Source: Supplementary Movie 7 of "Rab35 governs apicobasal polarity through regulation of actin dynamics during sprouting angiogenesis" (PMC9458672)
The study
The authors use cultured human umbilical vein endothelial cells (HUVECs), three-dimensional sprouts and zebrafish to ask what the small GTPase Rab35 and its partner proteins do in endothelial cells. DENNd1c belongs to a family of guanine exchange factors (GEFs) for Rab35.

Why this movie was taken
It is part of a set of live recordings in flat (2D) culture in which branched actin is perturbed with CK-666, an inhibitor of the Arp2/3 complex (1 µM in the methods). The HUVEC shown expresses TagRFP-DENNd1c (presumably red) and the filamentous actin marker GFP-LifeAct (presumably green); overlap looks yellow. Single panel, spinning-disk confocal. 42 frames, 5 s apart; the printed clock runs from 0 to 205 sec. The methods mention one minute of baseline before the drug, but "+CK-666" is printed on both the first and last frames, so the exact moment of addition in this file is unsure. No scale bar is seen.

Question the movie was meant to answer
Does the distribution of DENNd1c or of actin differ over time when Arp2/3 is inhibited, and if so where in the cell?

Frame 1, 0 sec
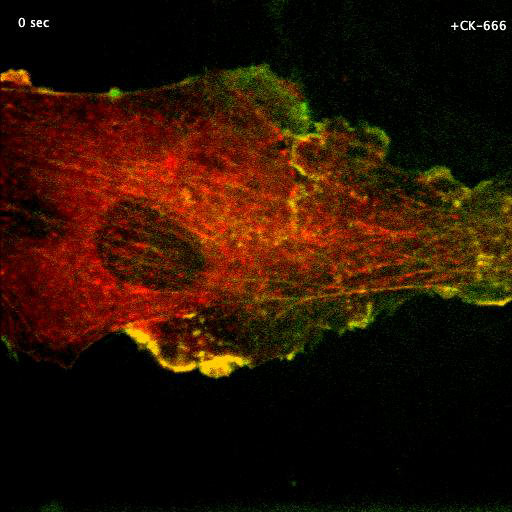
This endothelial cell builds two broad kinds of actin network. At protruding margins, Arp2/3 nucleates new filaments as branches on existing ones, and their growth pushes the membrane into lamellipodia and ruffles. Across the cell body, contractile bundles, largely Arp2/3-independent, carry tension between adhesions. DENNd1c loads Rab35, a GTPase of membrane recycling and actin control, with GTP; in other cells DENNd1c also binds actin, so it could place Rab35 activation on particular filaments. CK-666 holds Arp2/3 inactive without cutting existing branches, so branched networks should fade as they turn over, testing whether DENNd1c's position depends on them.

The cell is still spread and ruffled, so if the drug is already present it has not yet dismantled the edge. LifeAct marks a scalloped margin with several separate protrusions, and DENNd1c coincides with it most strongly in the thick ruffle beside the nucleus and in small puncta just behind, perhaps actin-coated vesicles or dorsal ruffles. Other lamellipodia are richer in LifeAct than in DENNd1c, so enrichment is uneven. Much DENNd1c fills the cytoplasm, sparse over the nucleus, and some follows the long bundles. Extra thickness in folded ruffles could exaggerate the overlap, so colocalization alone does not prove binding.

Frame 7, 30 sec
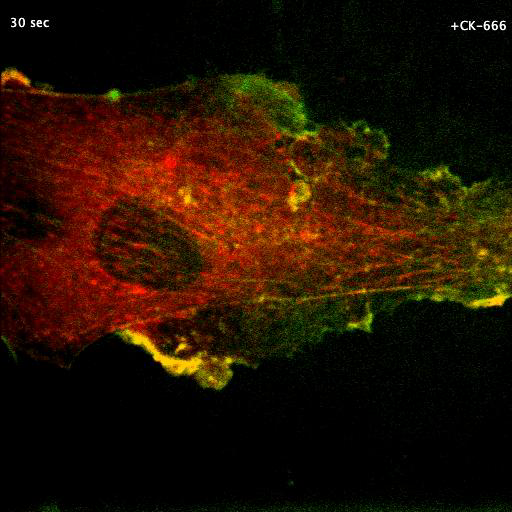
The cell is still remodelling its actin, losing it in some places and assembling it in others, and DENNd1c follows closely. In the ruffle beside the nucleus, the dense lump at its tip spreads outward within about 15 seconds into a rounded, dimmer lobe, while the adjoining band stays strongly labelled. LifeAct and DENNd1c thin together in the lobe, as expected if a fold opens out or a weakly supported membrane bulges under pressure. Several puncta behind the ruffle disappear, leaving a few larger patches.

In the cell body, the lower part of an actin line carrying both markers condenses into a small ring by 15 seconds, perhaps a dorsal ruffle closing into a macropinocytic cup. A second patch builds up nearer the nucleus, and LifeAct roughly doubles over its surroundings in both patches by 30 seconds. Both markers also rise in a dense strip along the extension's margin. Such local assembly, if it is branched actin, argues that Arp2/3 is still active. The opposite lamellipodium draws back slightly and stays LifeAct-rich but DENNd1c-poor, so DENNd1c does not simply mark all peripheral actin. Long bundles hold steady.

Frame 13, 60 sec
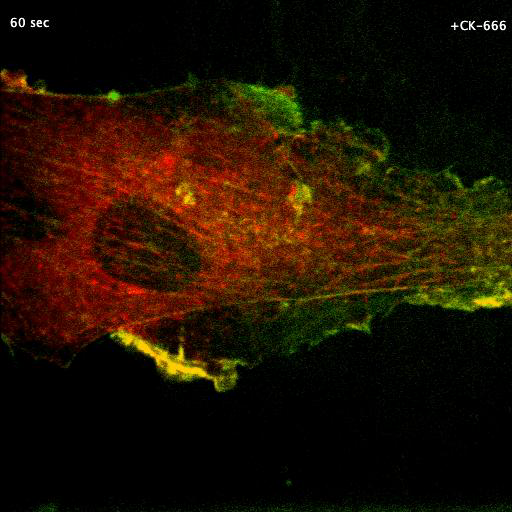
The endothelial cell is remodelling its protrusions unevenly, withdrawing some while others keep or gain actin, and DENNd1c stays on the actin that remains. In the ruffle beside the nucleus, the rounded lobe narrows to a small knob with a clearer LifeAct and DENNd1c rim, mostly after 50 seconds, while its tip stays where it was and the strong double-labelled band extends along its base. A fold rolling up would fit, as would a cortex reassembling under a bulge. The patch just behind joins the band by about 45 seconds, then draws out into a thin inward spike carrying both markers, possibly a bundle or a fold seen edge-on.

The opposite lamellipodium keeps retracting and its LifeAct becomes more concentrated, still with little DENNd1c, suggesting network compaction rather than fresh outgrowth. Along the extension, by contrast, the dense strip carrying both markers thickens further. The actin ring fills in to an irregular patch without leaving a clear vacuole, weakening the macropinocytic-cup reading, and the patch nearer the nucleus holds its gain. Long bundles persist. Withdrawal beside continued assembly looks more like ordinary ruffling than a cell-wide loss of Arp2/3 activity.

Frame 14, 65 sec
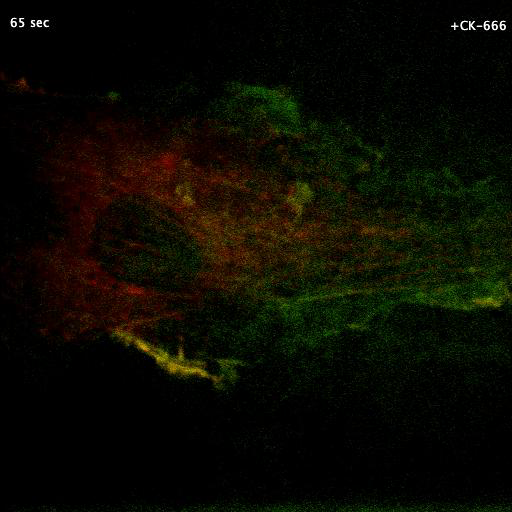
The endothelial cell probably has not changed its actin or DENNd1c in these five seconds. Both markers dim abruptly across the whole cell, DENNd1c by about two thirds and LifeAct by about 40 per cent, including the long bundles, which do not need Arp2/3, and the soluble cytoplasmic pool. DENNd1c-labelled bundles over the nucleus and the edge of the ruffle still stand out from their surroundings, so these structures are fainter rather than dismantled. A shift in focus, or briefly reduced light, explains this better than biology, and pipetting CK-666 into the dish after a one-minute baseline could cause either. If so, the retraction and ruffle rearrangement seen earlier were baseline ruffling, and the drug's effect should be judged from here on.

The ruffle beside the nucleus keeps its double-labelled band, inward spike and small knob in place, and the two cell-body patches also persist. Thin margins fade most, so the ruffle and patches may stand taller, though their initial brightness could also keep them visible. CK-666 must still enter the cell, and existing branches must then turn over before these networks thin.

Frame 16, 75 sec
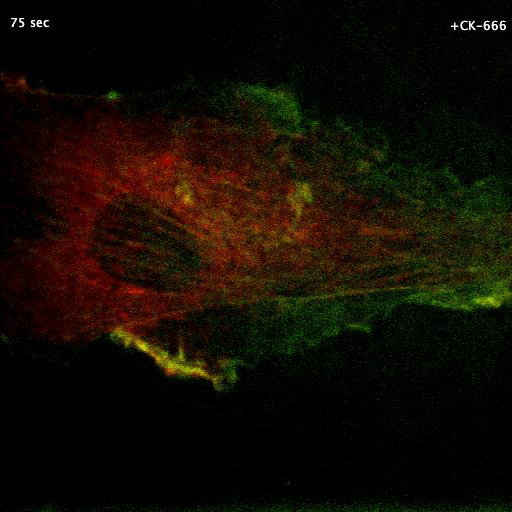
The endothelial cell has kept its actin architecture through the disturbance. Both markers return together between 70 and 75 seconds, though only partly, with LifeAct nearer its earlier level than DENNd1c, and the long bundles and thin margins reappear where they were. That supports an optical disturbance at 65 seconds rather than filament loss and fits drug addition just after one minute, though the recording cannot prove it.

Fine parallel bundles carrying DENNd1c cross the nuclear region again in the same positions as during the first minute. They are probably stress fibres beneath or over the nucleus that have regained signal, not newly assembled. DENNd1c thus associates with contractile bundles as well as edge actin, so Arp2/3 inhibition need not displace all of it.

The ruffle keeps its double-labelled band, inward spike and terminal knob, and the cell-body patches persist. The opposite lamellipodium remains LifeAct-rich and DENNd1c-poor. If CK-666 entered about 10 seconds ago, existing branches have not visibly dismantled. The band looks slightly richer in LifeAct relative to DENNd1c, but incomplete recovery of the signal could shift that balance.

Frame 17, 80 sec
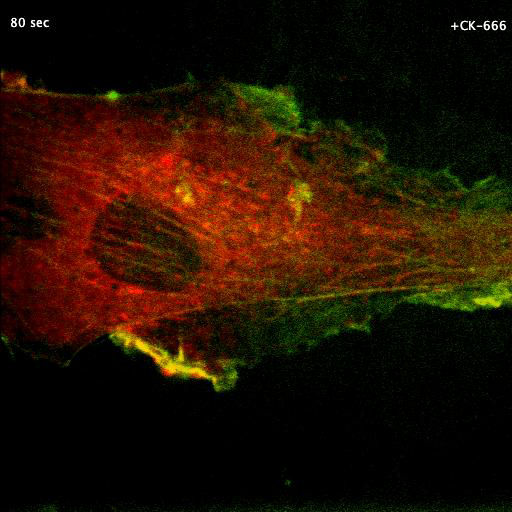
The endothelial cell has probably not redistributed DENNd1c or rebuilt actin in these five seconds. DENNd1c brightens across the cytoplasm, the fine bundles and the ruffle together, and cell outlines sharpen in both markers. Such a cell-wide rise without movement fits focus finishing its recovery, rather than recruitment. The ruffle band regains its DENNd1c relative to LifeAct, so the slight LifeAct excess at 75 seconds was probably incomplete refocusing.

The bundles across the nuclear region keep their positions, supporting established stress fibres. The long bundle beside the ruffle-side lamella also carries both markers along its earlier path, consistent with maintained tension. The thin concave edge beside the ruffle returns in its earlier place, probably membrane stretched between adhesions.

The ruffle's inward spike and knob, the cell-body patches and the LifeAct-rich opposite lamellipodium all persist near their earlier strength. The thin scalloped margins along the extension recover less of their LifeAct, which could be a slightly different focal plane or the first loss of the most sparsely supported actin. If CK-666 arrived just after one minute, the dense networks and their DENNd1c have outlasted roughly the first 15 seconds.

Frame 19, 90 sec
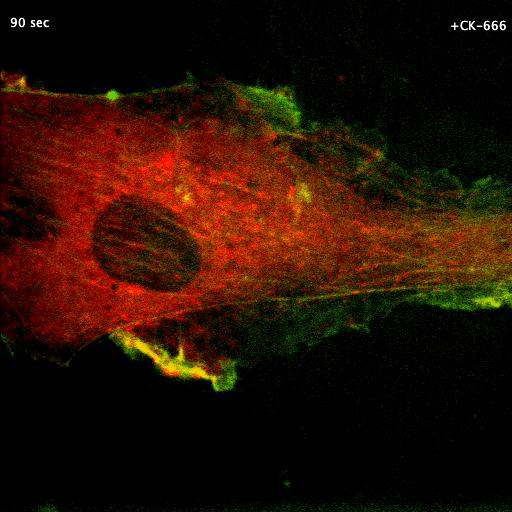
The endothelial cell is beginning to lose LifeAct from its thinnest actin while keeping the dense ruffle intact. The scalloped margins beside the opposite lamellipodium and along the extension dim between 80 and 90 seconds, and the dense strip at the extension's edge weakens in both markers. The patch nearer the nucleus fades slightly, the farther one less, and the farther patch's tail loses about half its LifeAct. About 25 to 30 seconds after the likely drug addition, sparse branched networks could be thinning as filaments turn over without replacement, and these might go before a thick ruffle.

A slightly higher focal plane explains much of this too: the nuclear outline sharpens, cytoplasmic DENNd1c rises above its level before the disturbance, and the thin ruffle-side lamella fades. If focus is the cause, the patches probably lie near the ventral surface, which weakens the dorsal-ruffle reading and the suggestion that they stand tall.

DENNd1c remains on the ruffle band, spike and knob, and the opposite lamellipodium stays LifeAct-rich. DENNd1c has therefore not visibly left dense edge actin, and its cytoplasmic rise cannot yet be called release from filaments.

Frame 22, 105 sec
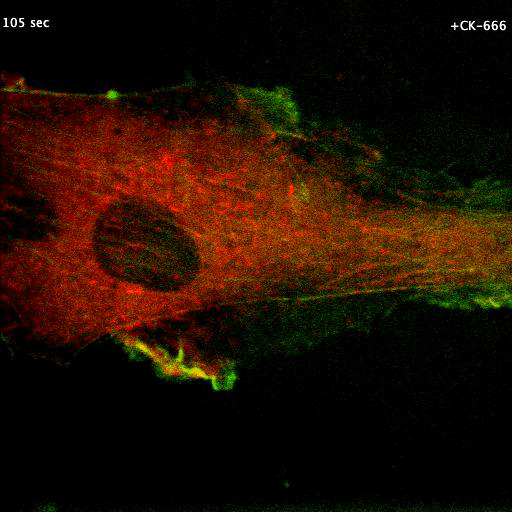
The endothelial cell is losing LifeAct selectively from its edges and small assemblies, about 40 seconds after the likely drug addition. The patch nearer the nucleus fades by 95 seconds and is essentially gone by 100, while the farther one drops to about half beside a small DENNd1c-rich spot. The scalloped rims flatten and almost vanish, and the dense strip along the extension and the opposite lamellipodium each lose about a quarter of their LifeAct. LifeAct over the cell body does not fall, so bleaching cannot explain this; filament turnover without Arp2/3 replacement fits, although a higher focal plane could hide thin margins.

The ruffle's double-labelled band becomes thinner and patchier, but its spike and knob stay in place. LifeAct now stands out along its outer rim and in the knob, hinting that DENNd1c is thinning there faster. Taken whole, the ruffle loses about a quarter of its DENNd1c, no more than the cytoplasm, where bleaching and focus probably account for the fall. The frames show no pool of released protein.

The long bundle beside the lamella persists, and the opposite lamellipodium dims without clearly retracting.

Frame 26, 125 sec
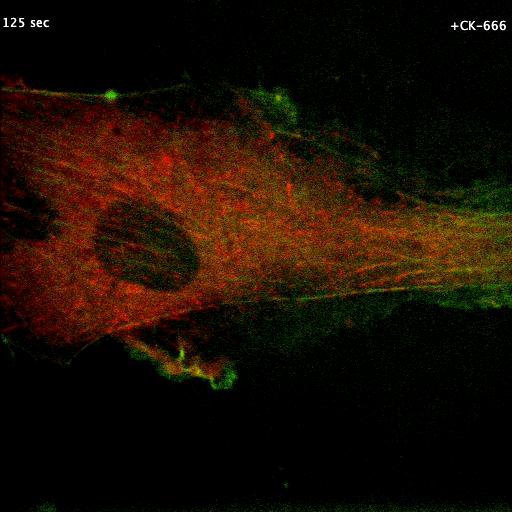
The endothelial cell is now thinning its dense ruffle actin while keeping its contractile bundles, about a minute after the likely drug addition. The double-labelled band keeps fading without the ruffle withdrawing, losing over 40 per cent of its LifeAct in 20 seconds. LifeAct over the cell body and extension holds level meanwhile, so bleaching is not the cause, and bundles in the extension and over the nucleus stay readable. This is expected if branched filaments turn over without Arp2/3 replacement, although a raised ruffle leaving the focal plane could add to it.

Along the band, LifeAct falls further than DENNd1c, leaving a DENNd1c-rich inner strip behind a LifeAct rim. The hint that DENNd1c thins faster therefore holds at most for the rim and knob. DENNd1c in the band still drops by about a third, more than twice the fall in the cytoplasm, so bleaching alone does not explain it. What remains may sit on membrane or in cytoplasm within the fold rather than on filaments.

The farther cell-body patch loses its last clear LifeAct, yet the DENNd1c spot beside it persists, so that spot probably does not need dense actin. The opposite lamellipodium dims without clear retraction, and a small LifeAct punctum appears within it.

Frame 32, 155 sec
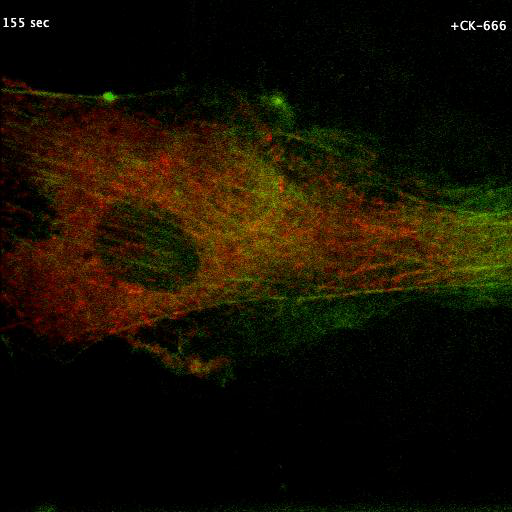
The endothelial cell has lost most LifeAct from its dense ruffle and is starting to gain it in the interior and thin lamella, roughly 90 seconds after the likely drug addition. The ruffle's rim, inward spike and knob dim sharply by 140 seconds, leaving a ragged DENNd1c-rich strip with little LifeAct. The opposite lamellipodium shrinks towards its LifeAct punctum, which brightens. Both changes fit branched filaments turning over without Arp2/3 replacement.

From about 140 seconds, LifeAct builds into a diffuse haze between the nucleus and the persistent DENNd1c spot, rising by about a quarter, and strengthens in the ruffle-side lamella and slightly in the extension. Actin and LifeAct freed from the ruffle could feed other networks, perhaps formin-built ones, but no transfer is seen: one signal falls and the other then rises. A focal plane nearer the ventral surface could also reveal this actin while losing a raised ruffle.

DENNd1c does not rise in the haze, though it dims less there than in the rest of the cytoplasm, and it still follows bundles in the extension. Bleaching probably explains much of its general decline, so it is not yet clear whether DENNd1c is partly retained where LifeAct builds.

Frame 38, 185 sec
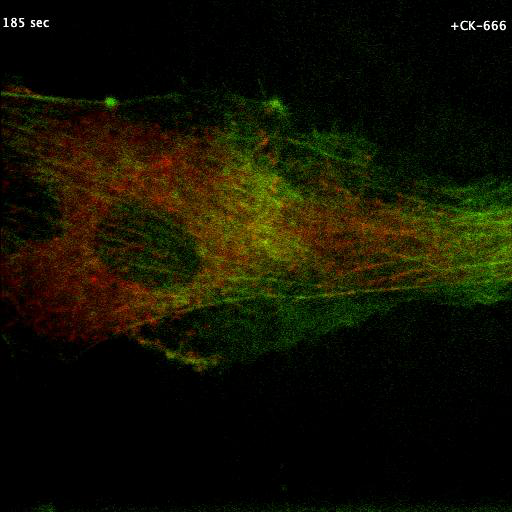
The endothelial cell keeps building up LifeAct in its interior while DENNd1c dims, about two minutes after the likely drug addition. The haze beyond the nucleus brightens by about another quarter from 155 seconds and becomes a patchy meshwork with short streaks, and bundles in the extension strengthen. Bleaching cannot raise LifeAct, so either actin is assembling there, probably without Arp2/3, or focus has settled closer to the ventral cortex. Clearer LifeAct stripes across the nuclear region favour some focus contribution.

The former ruffle draws in, losing its ragged outer tip and becoming a thin, smoother strip continuous with the LifeAct-rich lamella. LifeAct is again evident along it, so its near-loss was incomplete or partly optical. The opposite lamellipodium is now mainly a punctum with a fine spike, consistent with reduced branched actin. On the same side, the LifeAct-rich edge cable beside the nucleus begins to bow inward while the nucleus stays still, as tension would produce.

DENNd1c still follows bundles in the extension. It does not rise with the new meshwork but falls slightly less there than elsewhere, so weak association cannot be excluded, and its persistent spot fades. Bleaching probably explains part of this decline.

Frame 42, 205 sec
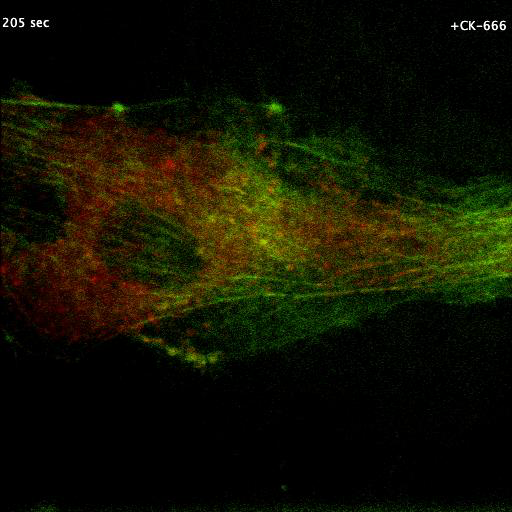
The endothelial cell is contracting slightly at the margin opposite the former ruffle, and its interior LifeAct meshwork has stopped rising, about 140 seconds after the likely drug addition. The LifeAct-rich edge cable near the nucleus continues to draw inward with its punctum, faster than before, while the nearby cytoplasm shifts a little the same way. This fits myosin tension continuing where branched actin no longer pushes outward, though no drug-free control is shown here.

The former ruffle remains a thin strip but becomes more beaded, with small foci carrying both markers, and its LifeAct rises by about a third from a low level, while its DENNd1c holds. These could be leftover filaments, condensed membrane folds, or actin regrown without Arp2/3; a focus change could contribute. DENNd1c is thus not fully lost from its residual actin. Bundles in the extension and over the nucleus persist in LifeAct.

The interior meshwork holds without clear DENNd1c enrichment. Overall, the cell loses dense edge actin and much of the DENNd1c there, while bundles survive. Bleaching affects DENNd1c far more than LifeAct, and focus drift could hide edge structures, so not all the loss can be assigned to Arp2/3 inhibition.

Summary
This endothelial cell combines Arp2/3-built branched actin at ruffles and lamellipodia with contractile bundles that hold tension. DENNd1c, a Rab35 activator, fills the cytoplasm and is enriched on some of this actin. From 0 to 60 seconds the cell both withdraws and assembles actin: the opposite lamellipodium retracts, while two cell-body patches and a strip along the extension gain LifeAct and DENNd1c. Both markers dim abruptly at 65 seconds and recover by 80, most likely a focus or light disturbance, possibly from adding CK-666. Thin scalloped margins and the strip then fade from about 85 seconds; the patch nearer the nucleus is lost by 100 and the farther one by about 125. Between 90 and 140 seconds the ruffle loses most of its dense LifeAct and much of its DENNd1c, and the opposite lamellipodium shrinks towards a punctum. Long bundles survive. From 140 seconds LifeAct rises in the interior, lamella and extension, the edge cable draws inward from about 150, and by 205 seconds the ruffle is a thin beaded strip. This order fits branched networks turning over without replacement while tension persists.

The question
Partly. Both distributions differ over time, most clearly at the ruffle beside the nucleus. DENNd1c and LifeAct coincide strongly there at 0, 65 and 90 seconds, are thin and partly separated at 125, and remain only as faint double-labelled foci at 205. From 90 to 125 seconds ruffle LifeAct falls by about 55 per cent while LifeAct over the cell body is unchanged, so bleaching is not the cause. Ruffle DENNd1c falls by about half, more than the cytoplasm, although DENNd1c does bleach (about a quarter of it in the first minute). This suggests that DENNd1c enrichment at the edge depends on branched actin. In a sister recording of the same study, a LifeAct cell expressing Rab35 kept ruffled margins through 145 seconds before the drug label, then lost about a quarter of its LifeAct-marked area in the next frame, which supports a drug effect. The movie cannot prove it: the supplement describes it as before and after CK-666, but the label is present throughout; withdrawal on one side precedes 65 seconds; focus shifts; and only one cell is shown, without a vehicle control. In vitro, CK-666 blocks branching by only some forms of Arp2/3 (PMC11316031), so survival of some actin does not show that it is unbranched.

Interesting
First, DENNd1c discriminates between edge networks: it is strong in the ruffle but weak in the LifeAct-rich opposite lamellipodium at 0 and 90 seconds. Membrane lipids or Rab35 might help recruit it. I am fairly confident of the difference, though fold thickness may exaggerate it. A membrane marker for ratio imaging, with lipid and Rab35 sensors, would test this.

Second, interior and extension LifeAct rises from 140 to 205 seconds without a matching rise in DENNd1c, although DENNd1c declines least where LifeAct rises most. Freed actin may feed formin-built networks. Confidence is low to moderate, because a more ventral focus could reveal existing actin; the sister Rab35 cell also shows more diffuse interior LifeAct after CK-666. Focus-locked z-stacks, with formin knockdown and vehicle controls, would separate these.

Third, a LifeAct-rich, DENNd1c-poor punctum on the edge opposite the ruffle persists almost throughout, and a second appears and brightens as the lamellipodium shrinks (125 and 205 seconds). They may be adhesion-anchored actin or retraction-fibre bases. Their presence is clear, their identity a guess. Paxillin and myosin-X imaging would test it.

